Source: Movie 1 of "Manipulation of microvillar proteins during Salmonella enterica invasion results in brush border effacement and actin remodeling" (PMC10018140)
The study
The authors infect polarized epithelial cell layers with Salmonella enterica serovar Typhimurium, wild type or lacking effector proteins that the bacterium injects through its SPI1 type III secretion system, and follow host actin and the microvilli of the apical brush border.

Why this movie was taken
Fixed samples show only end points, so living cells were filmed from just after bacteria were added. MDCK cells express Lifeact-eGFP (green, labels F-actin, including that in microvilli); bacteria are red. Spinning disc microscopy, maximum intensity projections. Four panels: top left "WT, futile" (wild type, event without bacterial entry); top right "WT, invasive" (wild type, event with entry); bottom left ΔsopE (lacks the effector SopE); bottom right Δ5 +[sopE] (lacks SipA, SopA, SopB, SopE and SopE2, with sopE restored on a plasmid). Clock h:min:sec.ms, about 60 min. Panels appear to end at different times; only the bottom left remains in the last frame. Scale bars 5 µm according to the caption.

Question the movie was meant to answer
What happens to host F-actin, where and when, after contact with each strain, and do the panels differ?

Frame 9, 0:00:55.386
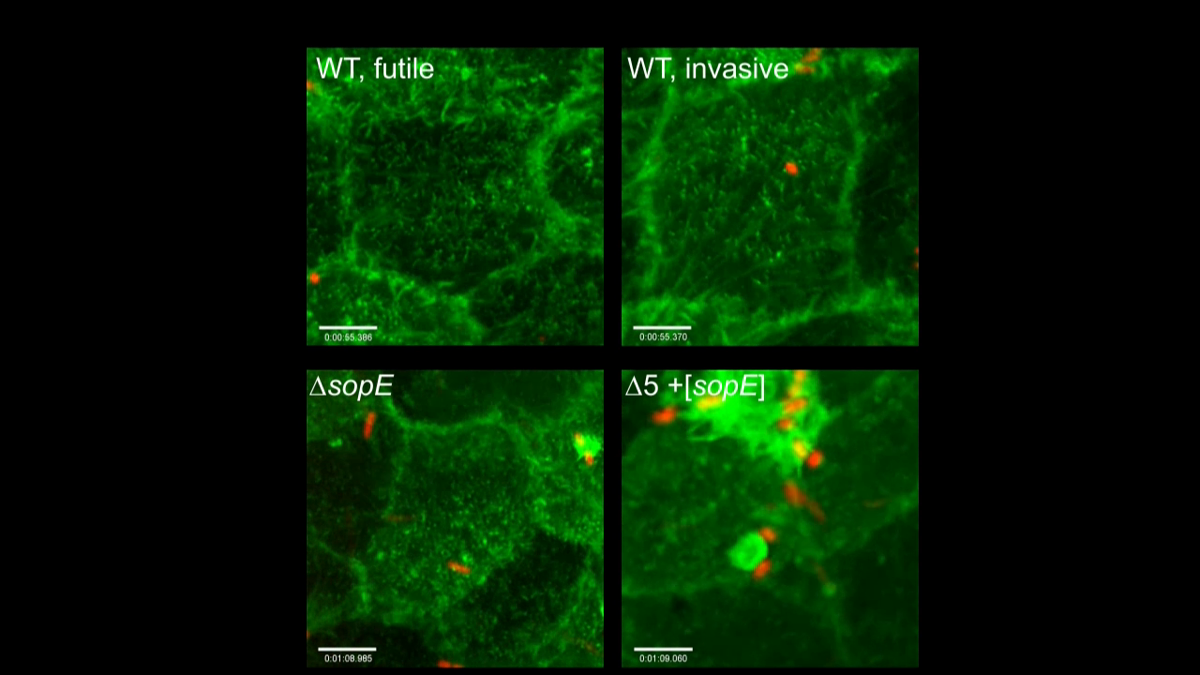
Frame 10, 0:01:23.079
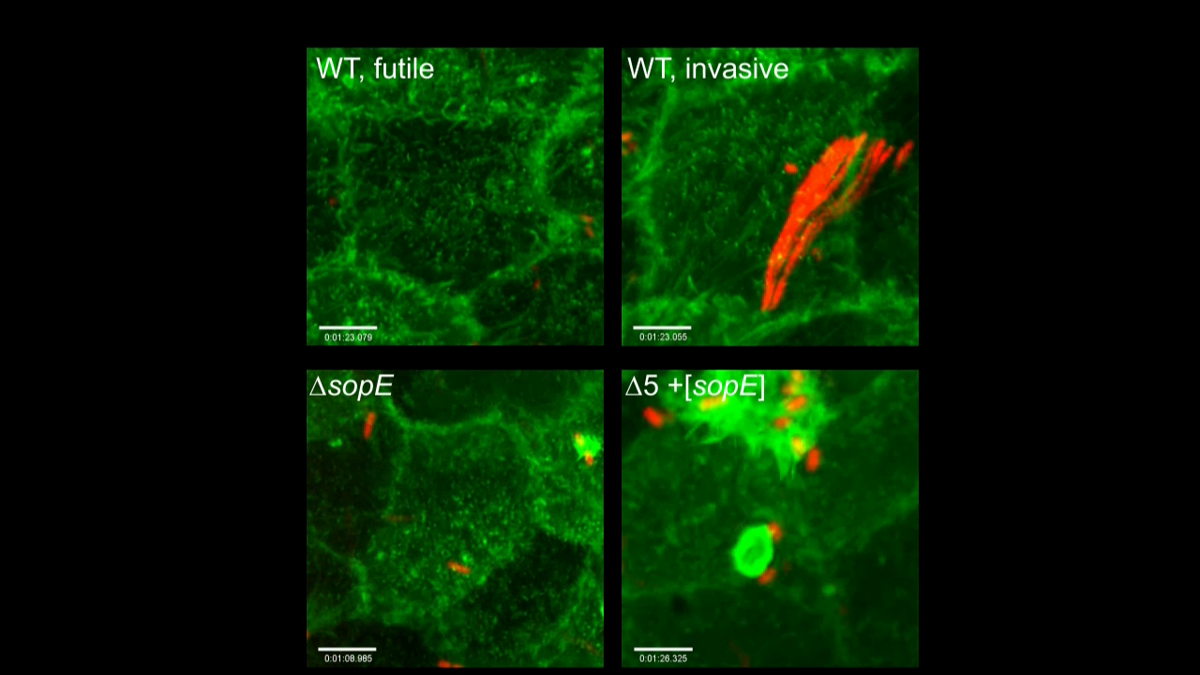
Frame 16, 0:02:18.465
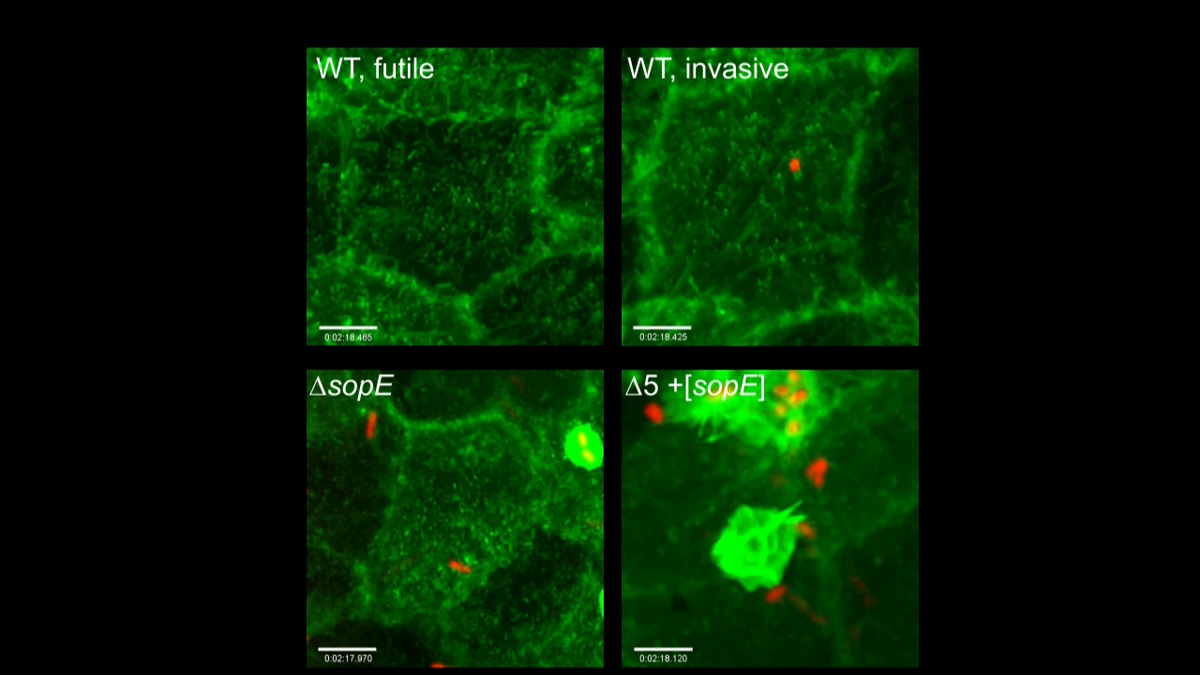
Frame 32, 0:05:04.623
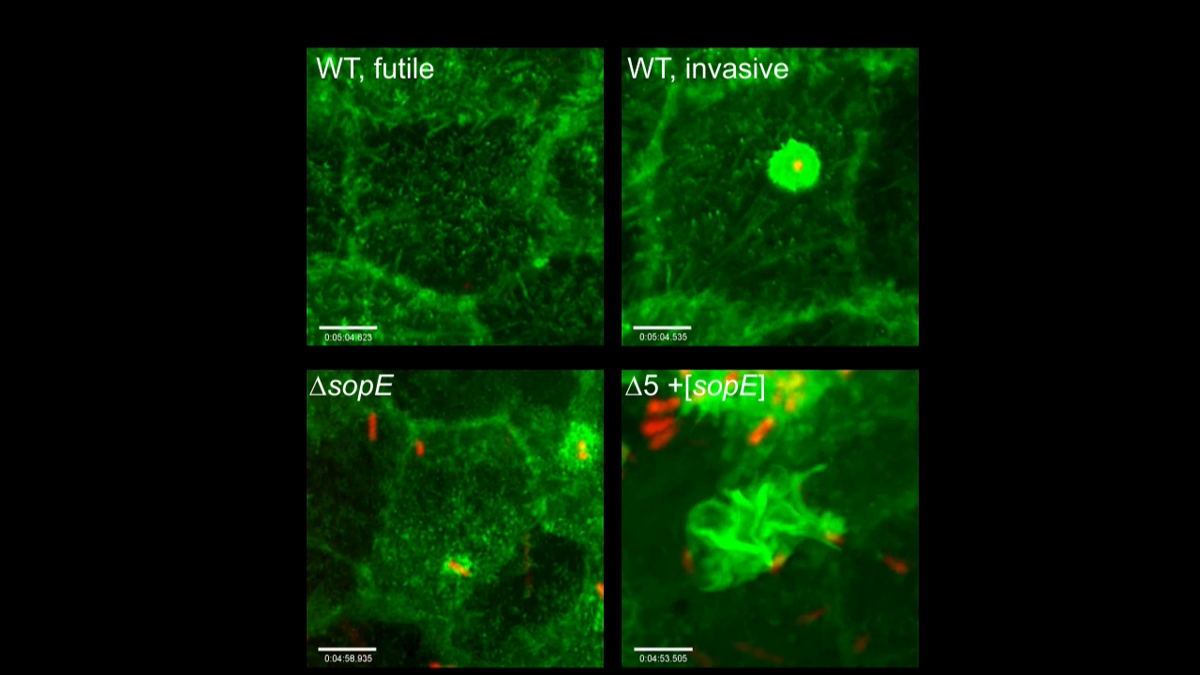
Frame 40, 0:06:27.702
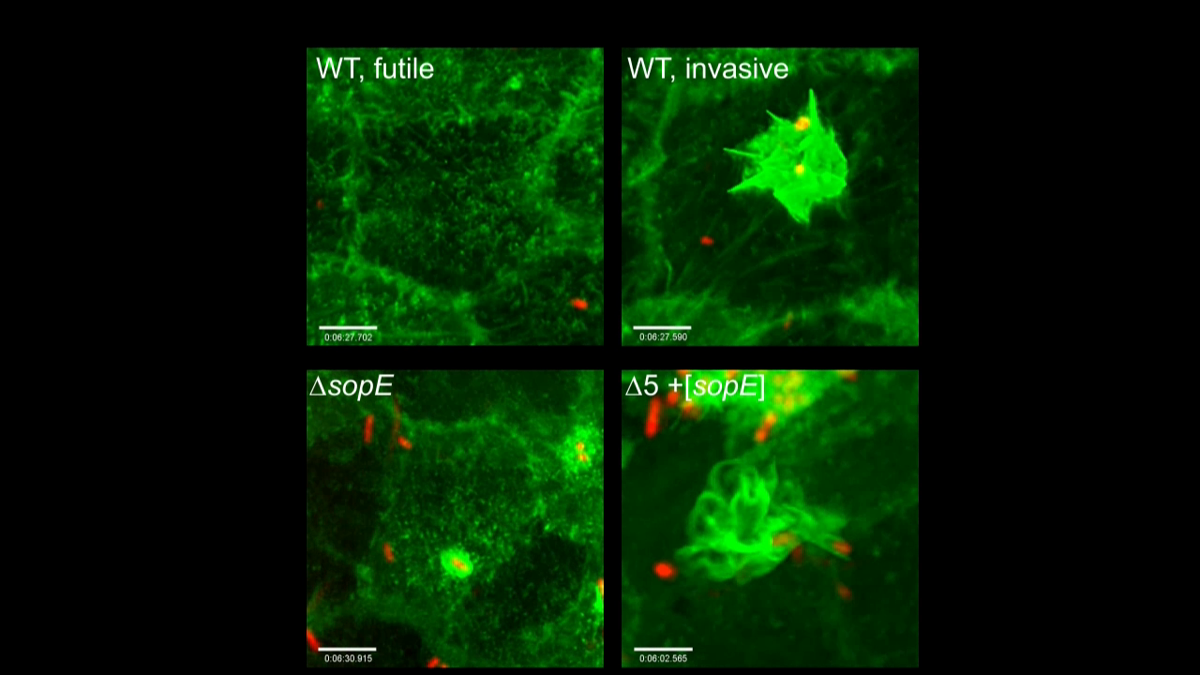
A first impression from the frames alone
Brush-border F-actin is lost across one cell within about 80 s of a local ruffle spreading, and the loss respects the cell boundary. Seen: microvillar puncta persist at 5:05 around a compact dome, then fall from about 0.6 to 0.2 per µm² by 6:28, far from the bacterium, while neighbouring cells keep dense F-actin. Long cables then become visible. The notes record weaker repeats with the second and fourth ruffles. Inference: the loss follows the spreading stage rather than dome formation, as expected if ruffle size drains a cytosolic pool. A diffusing effector, or tension spreading through the membrane, could also act at this speed. Lifeact may itself be drawn to the ruffle, so dimmer puncta need not mean dismantled bundles.

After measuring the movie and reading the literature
Invaded cell's microvilli fade as ruffle grows
In both wild-type-invaded cells that could be measured, the actin label in microvilli faded across the whole cell as the bacterial ruffle grew, as the source paper already reports; most of that fading is shared by the diffuse label, so the movies alone cannot say how much is real loss of microvilli.

The test that would decide the matter, a membrane or second actin marker during the fade, cannot be run on these movies. What follows is about label, with structure inferred.

A wild-type Salmonella raises a small actin dome on an MDCK cell at about 4:37, and within two minutes a large ruffle. The microvillar puncta over the rest of the cell fade: 0.53 per µm² at 4:37, 0.48 at 5:05, 0.20 at 6:28, about 0.1 by 9:41. New images come only every 28 s. The first reader saw this correctly.

It recurs. Puncta fell in 4 of 4 scorable wild-type ruffles, in 2 of 2 cells: three in this cell (a check for the later two) and one in the DMSO panel of Movie 2. The futile panel holds steady, the ΔsopE panel nearly so, and under cytochalasin D puncta density does not fall.

Several measurements narrow the reading. Loss tracks ruffle area from early on (r = -0.98 and -0.92), so a distinct spreading stage is not established. Diffuse green falls too. With a threshold-free measure, puncta contrast reaches 0.52 of baseline while diffuse reaches 0.66; in Movie 2, 0.33 and 0.43. Most of the fall is therefore shared, as probe drawn into the ruffle would give; only the excess points to microvilli. Basal cables, which Fig S3B places below, also dim in absolute terms and do not settle it. In favour of real loss, a neighbour of equal brightness in Movie 2 carries twice the puncta, and fixed phalloidin and AFM images show disrupted microvilli.

The cell boundary is respected only in part. Movie 2's dark neighbour is steady; in Movie 1 neighbour puncta contrast at frame 40 is 0.88 and 0.71 against 0.55 inside. Distance does not matter in 2 of 3 ruffles, but in Movie 2 the nearest 3-6 µm falls furthest. This leans toward a shared pool without excluding a fast diffusing signal. Tension is untested. Puncta density returns in the Movie 2 cell once the ruffle has gone, as microvilli or reticular actin.

The paper already reports the core result: Fig 4A shows this cell, 4C a distant area losing signal as the ruffle forms, 4D 14 events per strain; Fig 5, 6 and 7 argue for G-actin consumption plus villin. A 2024 follow-up adds flatter surfaces and ezrin loss. What is left is modest: area scaling, ring and neighbour numbers, and a caution that the live Lifeact decay overstates loss of microvilli.

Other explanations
(1) Lifeact drawn into the ruffle, bundles largely intact: for, diffuse and puncta fall nearly together, absolute cable dimming, recovery; against, excess puncta loss in 2 of 2 cells and fixed phalloidin/AFM images. 30% as main cause; very likely a contributor.
(2) Villin-PLCγ-Ca2+ severing (paper's Fig 7C): for, villin knockdown in C2BBe1 keeps microvilli, though it also shrinks ruffles; the near ring falls furthest in 1 of 3 ruffles; against, no gradient in 2 of 3; fast Ca2+ would be missed at 28 s. 12% alone.
(3) Membrane tension or membrane drawn into the ruffle: no marker, untested. 5%.
(4) Focus drift, bleaching or display scaling: against, futile panel flat, Movie 2 neighbour flat, recovery; for, Movie 1 neighbours dim by 5-29% at frame 40, so a small general part cannot be excluded. 3% as main cause.

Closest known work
PMC10018140 (opened): nearest; same movie, same result, same explanation. Left over: area scaling, ring measurement, neighbour numbers and the shared diffuse fall.
PMC11183102 (opened in passages): same group, 2024; flatter apical surface by AFM in WT-infected cells, ezrin lost from the apical side, brush border not restored; later than the 80 s window.
PMC6586355 (search abstract only): actin networks compete for a limited protein pool in vitro.
PMC7717565, PMC6397297 (search abstracts only): Lifeact artefacts in general.

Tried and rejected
Loss beginning only at spreading: not established. Preserved cable contrast as proof against probe depletion: withdrawn, since absolute cable brightness falls and projection unmasks cables. Absence of any gradient: narrowed to 2 of 3 ruffles. Texture correlation as puncta survival test: uninformative. Mass balance: unusable because of projection and saturation. Third ruffle: starts in a depleted cell. Background-normalised counts may include noise peaks, so the threshold-free contrast was added.

